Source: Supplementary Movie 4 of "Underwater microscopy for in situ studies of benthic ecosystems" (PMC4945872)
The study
The authors build a diver-deployed underwater microscope with a long working distance objective, an electrically tunable lens and focused LED illumination, and use it to image living seafloor organisms, mainly reef-building corals, in the sea without touching them.

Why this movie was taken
It is part of an observational study of coral-coral competition on the reef at Eilat (4 to 8 m depth). A loose Stylophora fragment (right) was moved to about 1 mm from a Platygyra colony (left), and the gap was filmed unattended at night. Single panel, 3x objective, reflected light (most probably white LEDs; not stated for this movie), no stain or fluorescent marker, so colours are those of the living corals. Recorded at 1 frame per s and played at 480x live speed; distinct frames in the file are roughly 48 s apart (estimated from the playback). The clock at upper right gives elapsed time, 0 to 297 min. Scale bar 1 mm.

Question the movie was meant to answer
What, if anything, does each coral do when the two genera are placed side by side overnight, where, and when?

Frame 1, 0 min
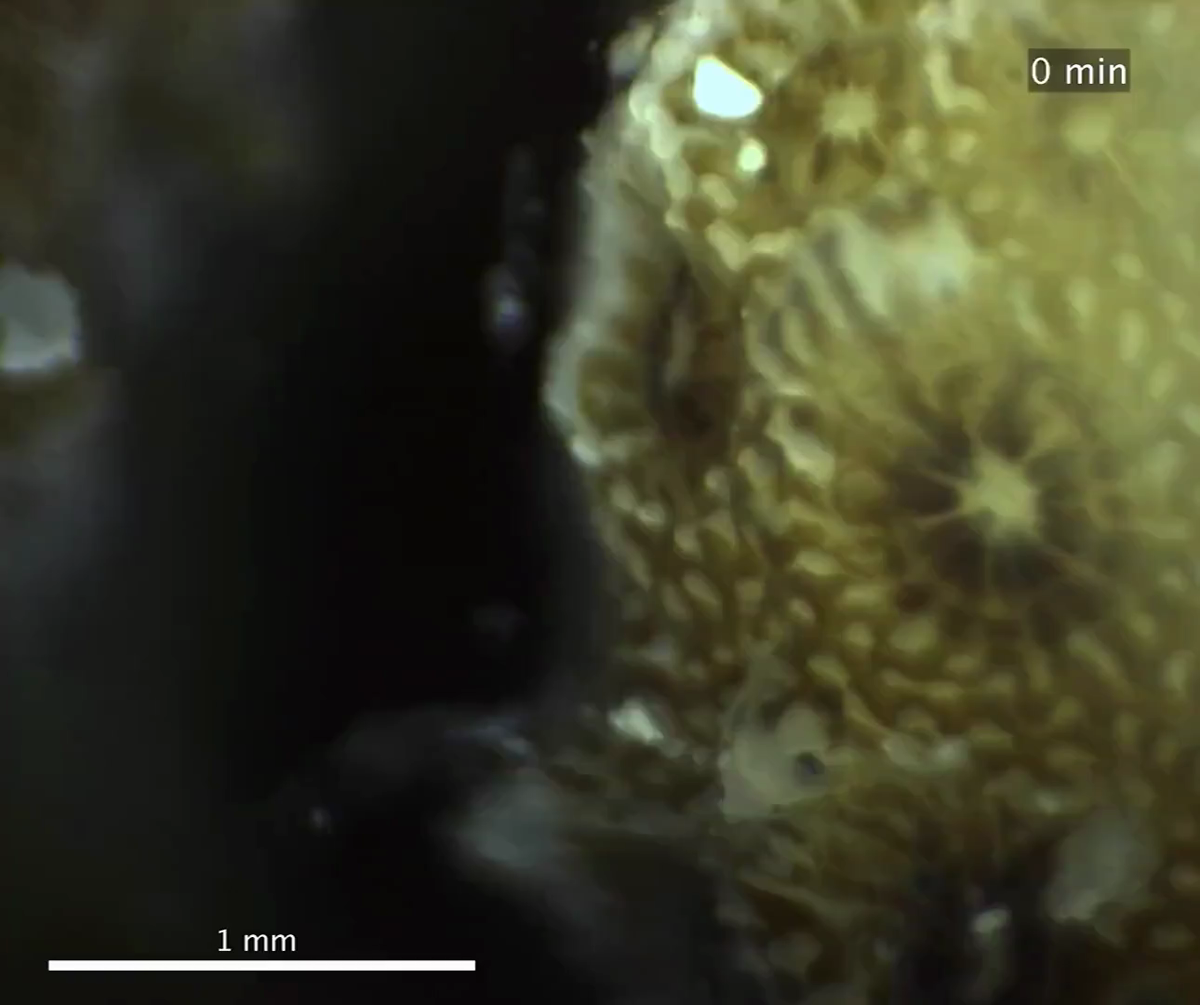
Two colonial corals face each other here across about 1 mm of seawater. Each is a sheet of polyps joined by living tissue (the coenosarc) over a skeleton, and each normally feeds on sugars from algae living in its gastrodermal cells, plus prey caught with stinging tentacles. Each polyp's gut is divided by mesenteries, whose free edges carry filaments packed with stinging cells and digestive gland cells. In other work, many stony corals push these filaments out onto a neighbour and digest its tissue, or attack with elongated tentacles. Placing the fragment nearby asks whether either coral does so, with Platygyra probably the stronger opponent.

At the start, neither coral is visibly attacking. The Stylophora polyps look retracted: no tentacles stand out, and the clearest polyp shows a pale star with radiating partitions, probably the central skeletal column and septa beneath thin tissue. The pigmented coenosarc, its pigment mostly from algae, still covers much of the surface between polyps. Pale patches near the edge could be exposed skeleton, mucus or handling damage. No filament or tentacle can be made out in the gap, although Platygyra is out of focus and fine structures there could be missed.

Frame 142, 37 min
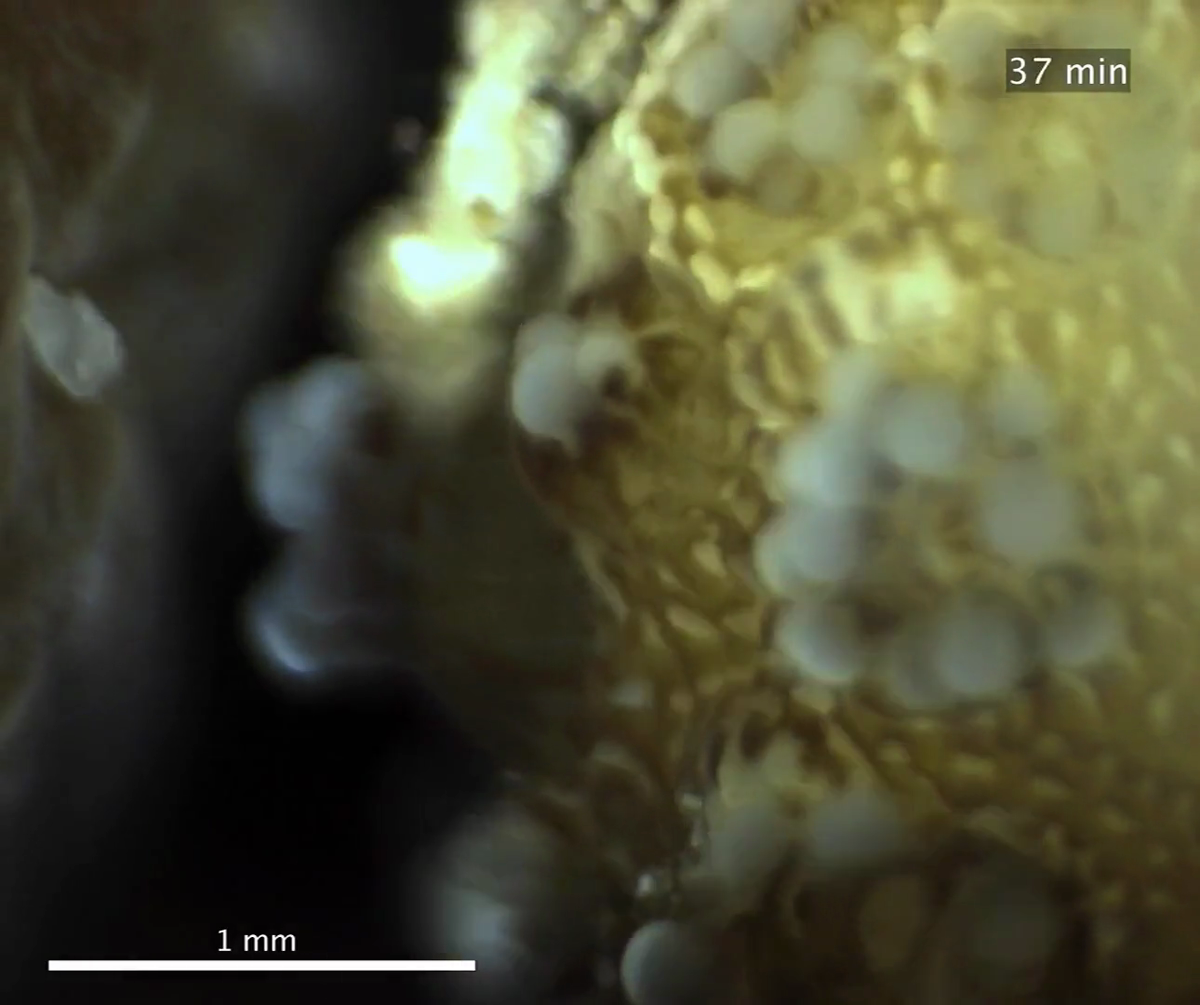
The Stylophora polyps have come out and opened. Each probably relaxes its retractor muscles while cilia pump seawater into the gut, inflating the column and hollow tentacles. The clearest polyp still showed its pale star at 6 min, was emerging by 13 min and had a ring of round-tipped tentacles by 19 min, hiding the star. This supports the earlier reading that it was retracted. The knobs are probably tentacle tips rich in stinging cells.

Polyps far from the gap opened too, so this looks more like night-time feeding posture, or recovery from handling, than a directed attack. Even so, a polyp at the margin has stretched its translucent column well over half a millimetre into the gap, carrying its tentacles toward Platygyra.

The granular clump that appeared beside the edge by 25 min and kept changing is probably mucus-bound sediment, possibly with a small animal, rather than digestive filaments. Platygyra's tissue margin may have swelled slightly toward the gap, but it shows no filaments or tentacles.

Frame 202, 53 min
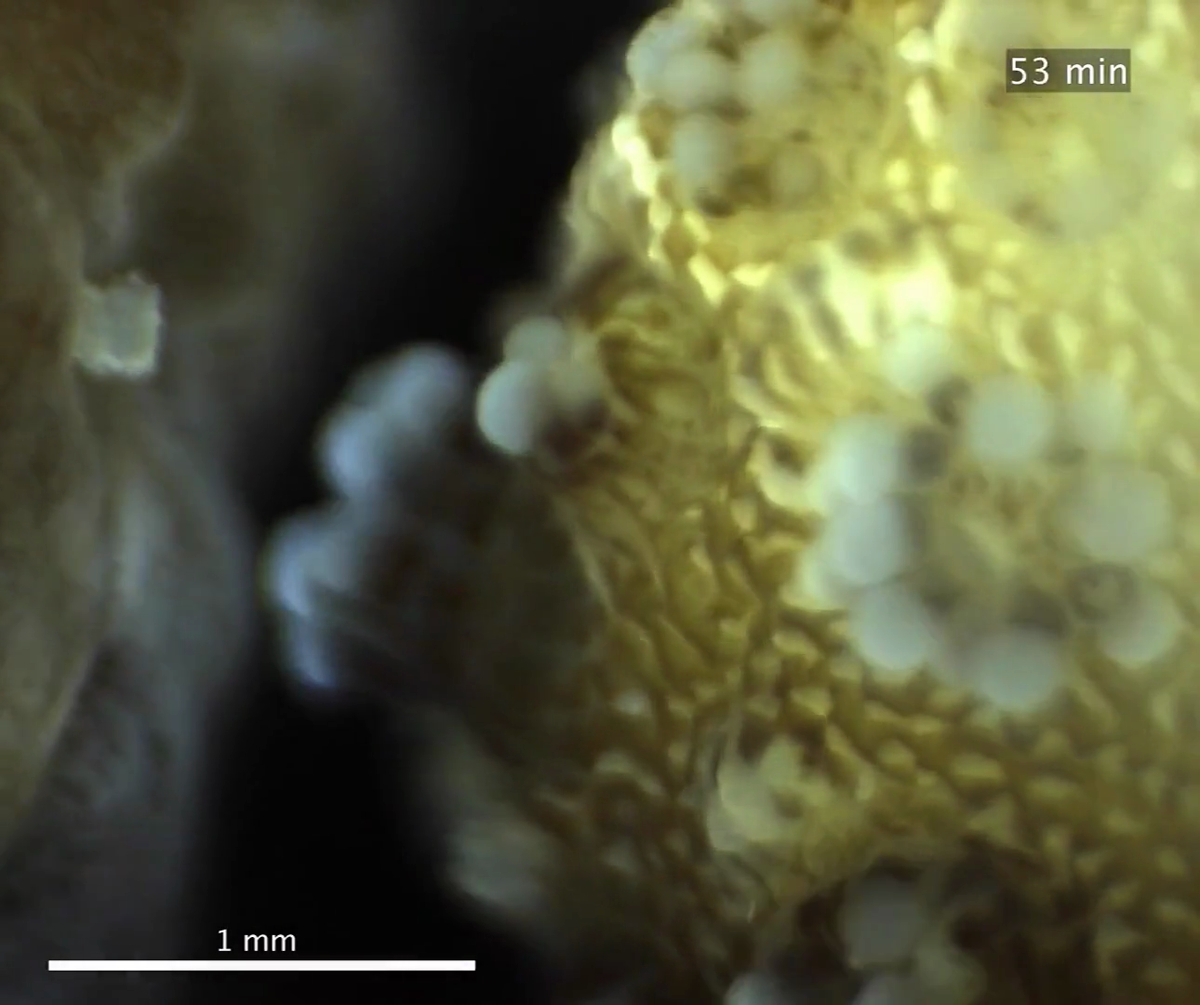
Stylophora's marginal polyp keeps working the gap with its tentacles, but neither coral is visibly attacking. Its lowest tip reaches Platygyra's blurred margin, as seen in projection, around 43 to 45 min and again at 51 min, drawing back in between and bunching slightly by 53 min. Because Platygyra lies at another depth, contact is uncertain. This back-and-forth fits muscles bending and shortening water-filled tentacles, as in searching for prey, better than a sustained advance on a rival. The polyp farther inside also folds inward at 49 min and then reopens its tentacle ring, so activity is not confined to the border.

The granular clump broke up around the marginal tentacles at 43 min and was mostly gone by 46 min; pale material on the polyp's lower flank also came and went. This loose behaviour supports debris in mucus over digestive filaments. Cilia, tentacle movements or water flow could have cleared it.

Platygyra's margin now bulges farther into the gap. It carries an attached particle about 0.1 mm, mostly by 40 min, and its soft edge gains roughly another 0.1 mm by 53 min. Its tissue is probably inflating with seawater, though slight colony movement could contribute. No filaments are visible.

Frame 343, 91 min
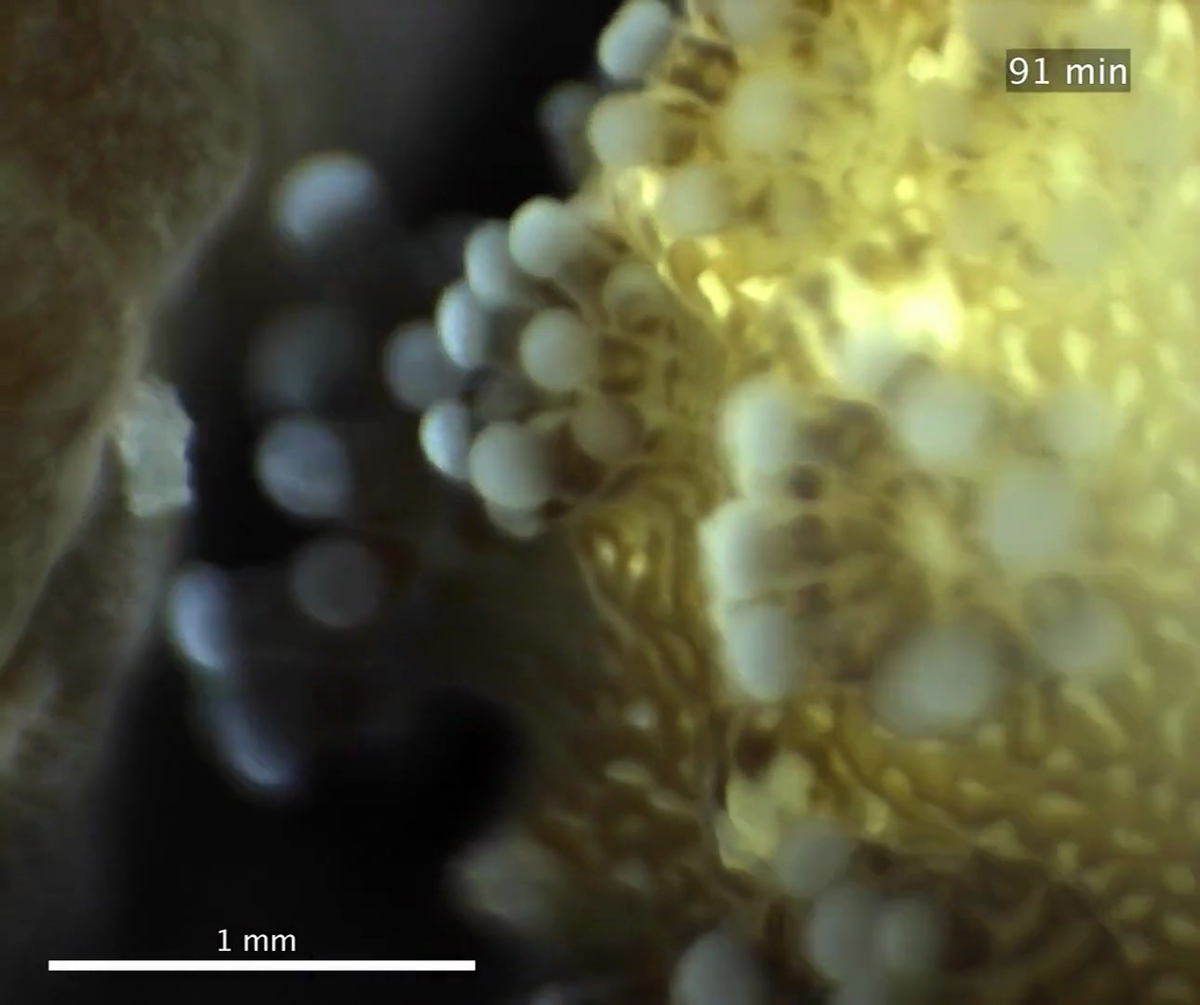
Stylophora is filling more of the border with open polyps, while Platygyra abruptly reshapes its tissue margin. Stylophora's stretched marginal polyp bunches and shortens at 57 to 60 min, then has re-extended with separated tentacles by 66 min. Its neighbour on the edge unfolds from a few knobs by about 63 to 66 min, folds its tentacles down again at 69 to 71 min, and then reopens into a full crown by 79 to 85 min. Muscles shortening and relaxing around a seawater-filled column and tentacles would produce this. Both still look like feeding posture, since polyps farther inside are open too. Loose material below the marginal polyp and beside the edge crown comes and goes, again behaving like debris.

Platygyra changes fastest between 85 and 91 min: one tissue lobe bulges into the gap, its attached particle shifts about a quarter of a millimetre along the margin, and neighbouring blurred tissue withdraws. Muscle contraction moving fluid between tissue regions could do this, perhaps in response to nearby tentacles. Some tips are now within about 0.2 mm, but neither contact nor filaments are clear.

The inner Stylophora polyp's star shows again while its tentacles are out, so the star alone does not indicate retraction.

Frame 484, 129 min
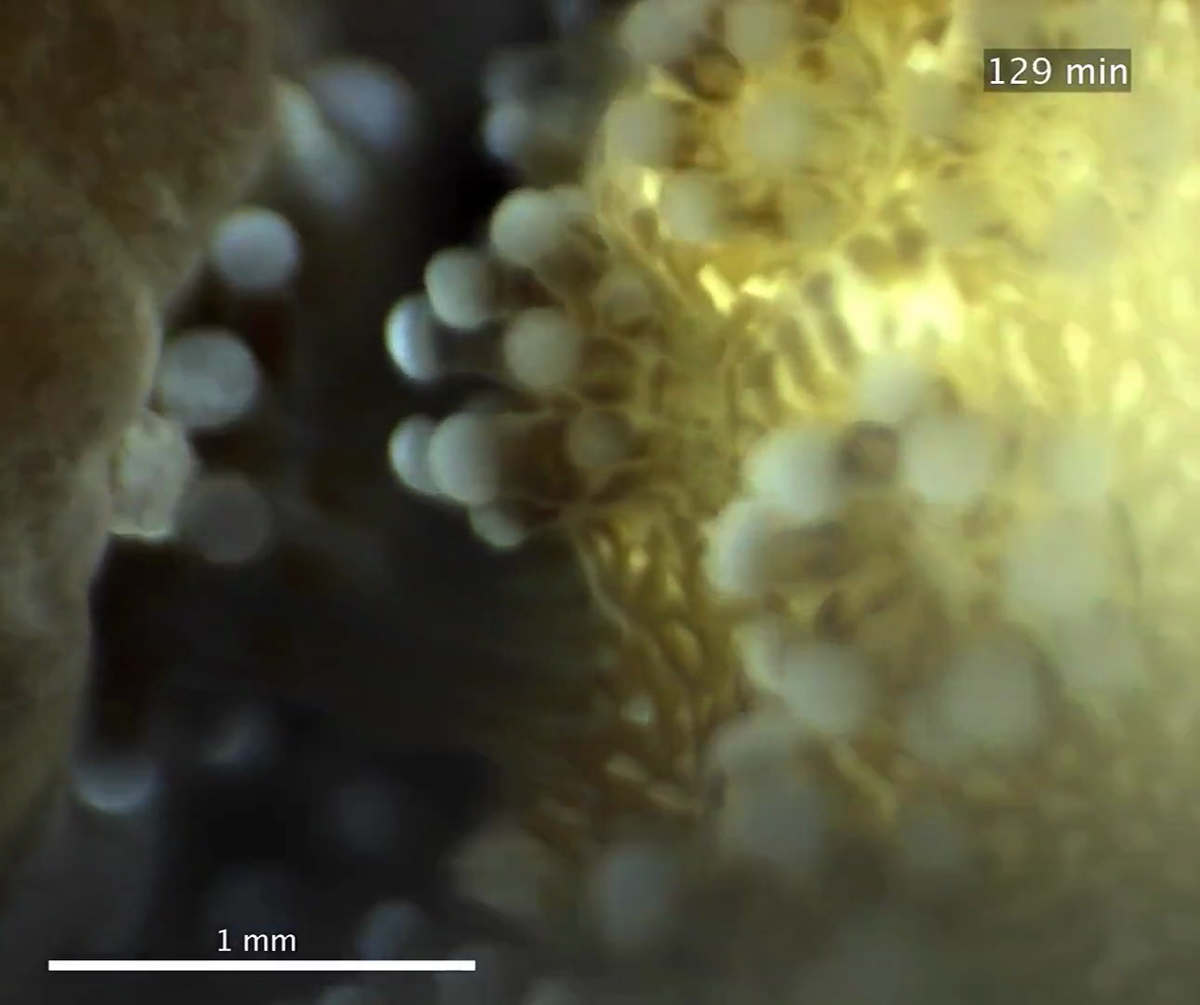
Stylophora's marginal polyp has swung its tentacles right up to Platygyra, and several polyps briefly switched posture, probably in response to passing food or debris. Tips beside Platygyra's attached particle come and go: the polyp bends most of its crown back toward its own colony at 108 to 114 min, then returns. By 129 min several tips line Platygyra's margin, apparently touching, though overlap at different depths could look the same.

At 116 to 118 min a bright granular body lies among two tentacle tips in the gap. The inner polyp has folded its tentacles over its mouth and the edge polyp has drawn its crown together. By 119 min the body has moved on to Platygyra's particle, so the tentacles did not hold it. By 123 min the inner crown is open again and another scrap sits near an edge tentacle; both are gone by 129 min. Closing inward suits prey handling, but no swallowing is visible, so a protective flinch is equally possible.

Platygyra's margin keeps reshaping, its particle shifting back and forth, and now forms rounded, probably fluid-filled lobes. A pale elongate structure by its upper margin may be a Stylophora tentacle seen side-on; no filaments are identifiable.

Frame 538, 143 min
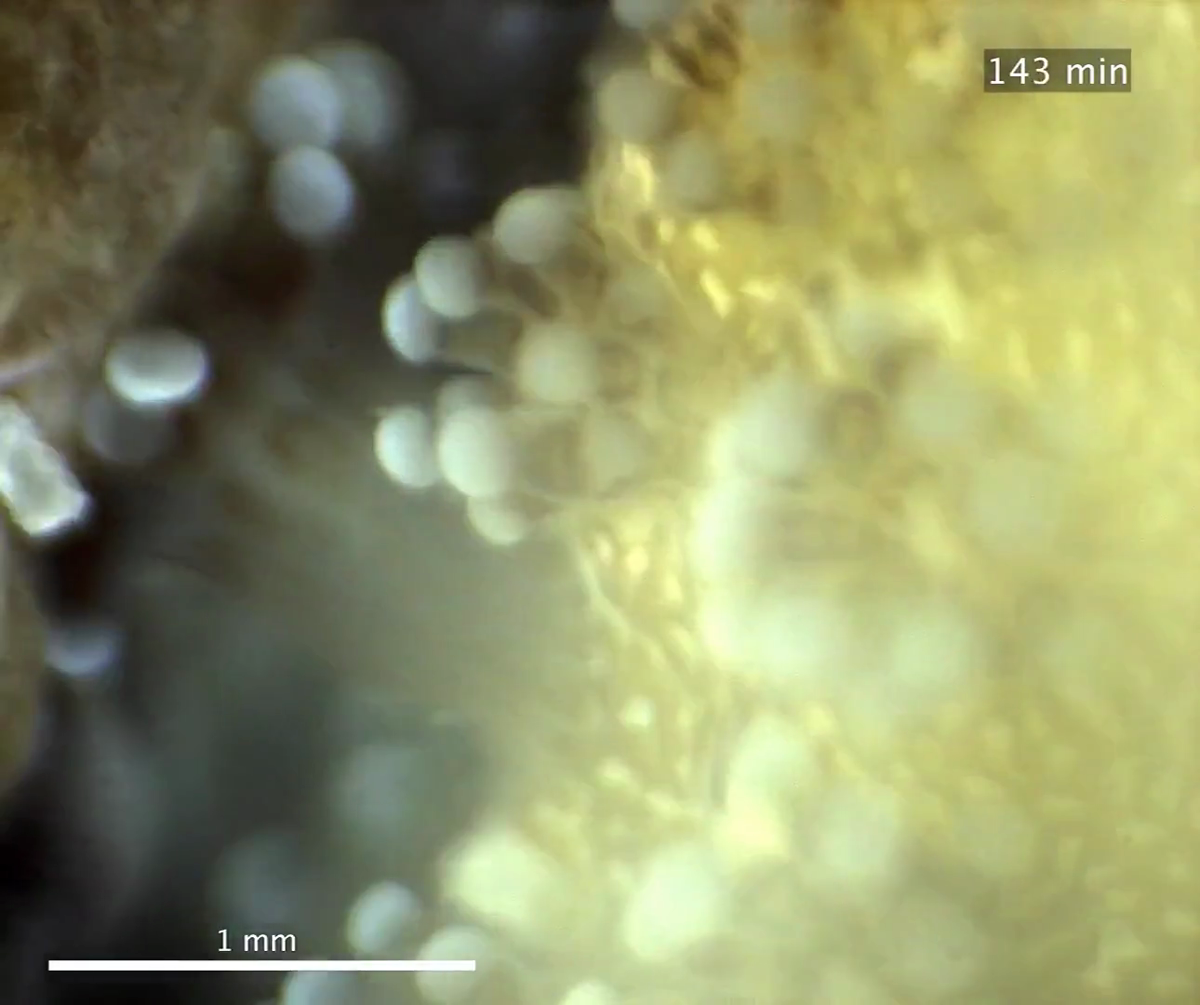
Platygyra is pulling part of its margin back after Stylophora's tentacles pressed against it. At 131 to 132 min one tip lies flattened along the margin while others stand off it, and several line the margin again by 132 to 134 min. The lower Platygyra lobe and its attached particle withdraw between about 131 and 134 min, partly re-advance by 139 to 141 min, then draw back again by 143 min. The particle ends about a quarter of a millimetre farther from Stylophora. The upper lobe stays near its earlier position and Stylophora's edge crown barely shifts, so local muscle contraction squeezing fluid out of the lobe is likelier than whole-colony or camera movement.

Some Stylophora tips later follow into the vacated space. Contact or stinging could have triggered the withdrawal, but Platygyra was already reshaping, and neither discharge nor tissue damage is visible.

Stylophora's inner polyps stay open, though haze hides detail. A bright scrap near the tentacles at 134 min is soon gone, like earlier debris. No digestive filaments are identifiable.

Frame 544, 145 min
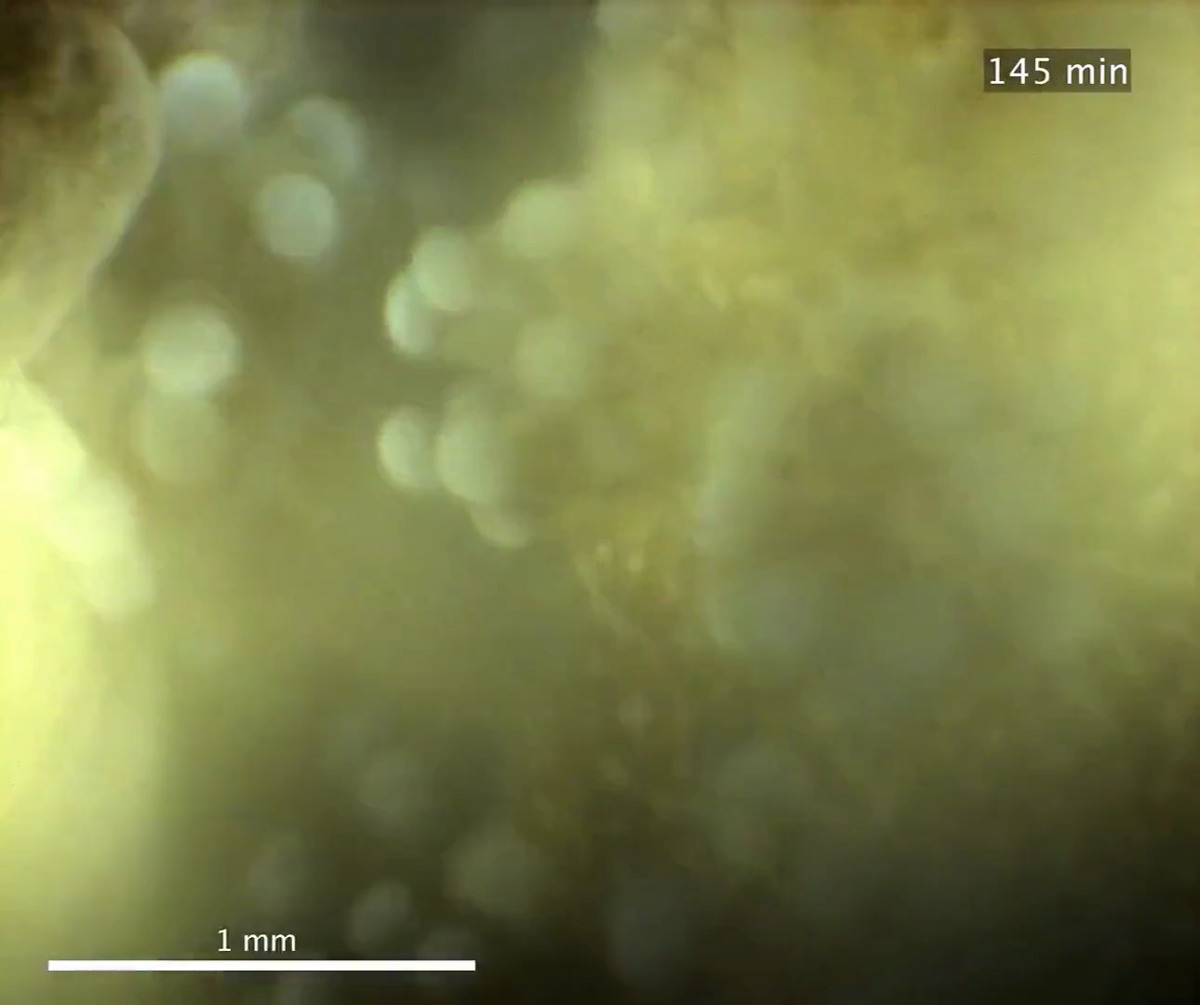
Platygyra is now drawing back its upper margin as well, the part that had held still while the lower lobe withdrew. By 144 min this lobe has retreated, and at 145 min it has a smooth, rounded, translucent edge. Contracting muscle is probably moving fluid into other tissue, so withdrawal along the border is no longer limited to one lobe.

Round tentacle tips, probably Stylophora's, follow it: one beside the upper lobe shifts roughly a quarter of a millimetre toward Platygyra. That fits continued probing, and touch could be prompting the retreat, though contact and stinging remain unresolved.

Stylophora's edge crown barely moves, and its inner polyps show no clear retraction. The sudden haze and glare over Platygyra come as Stylophora's lower side darkens, so they more likely reflect altered lighting or something near the optics than bleaching or a burst of mucus. The glare hides the lower lobe, so filaments there could be missed.

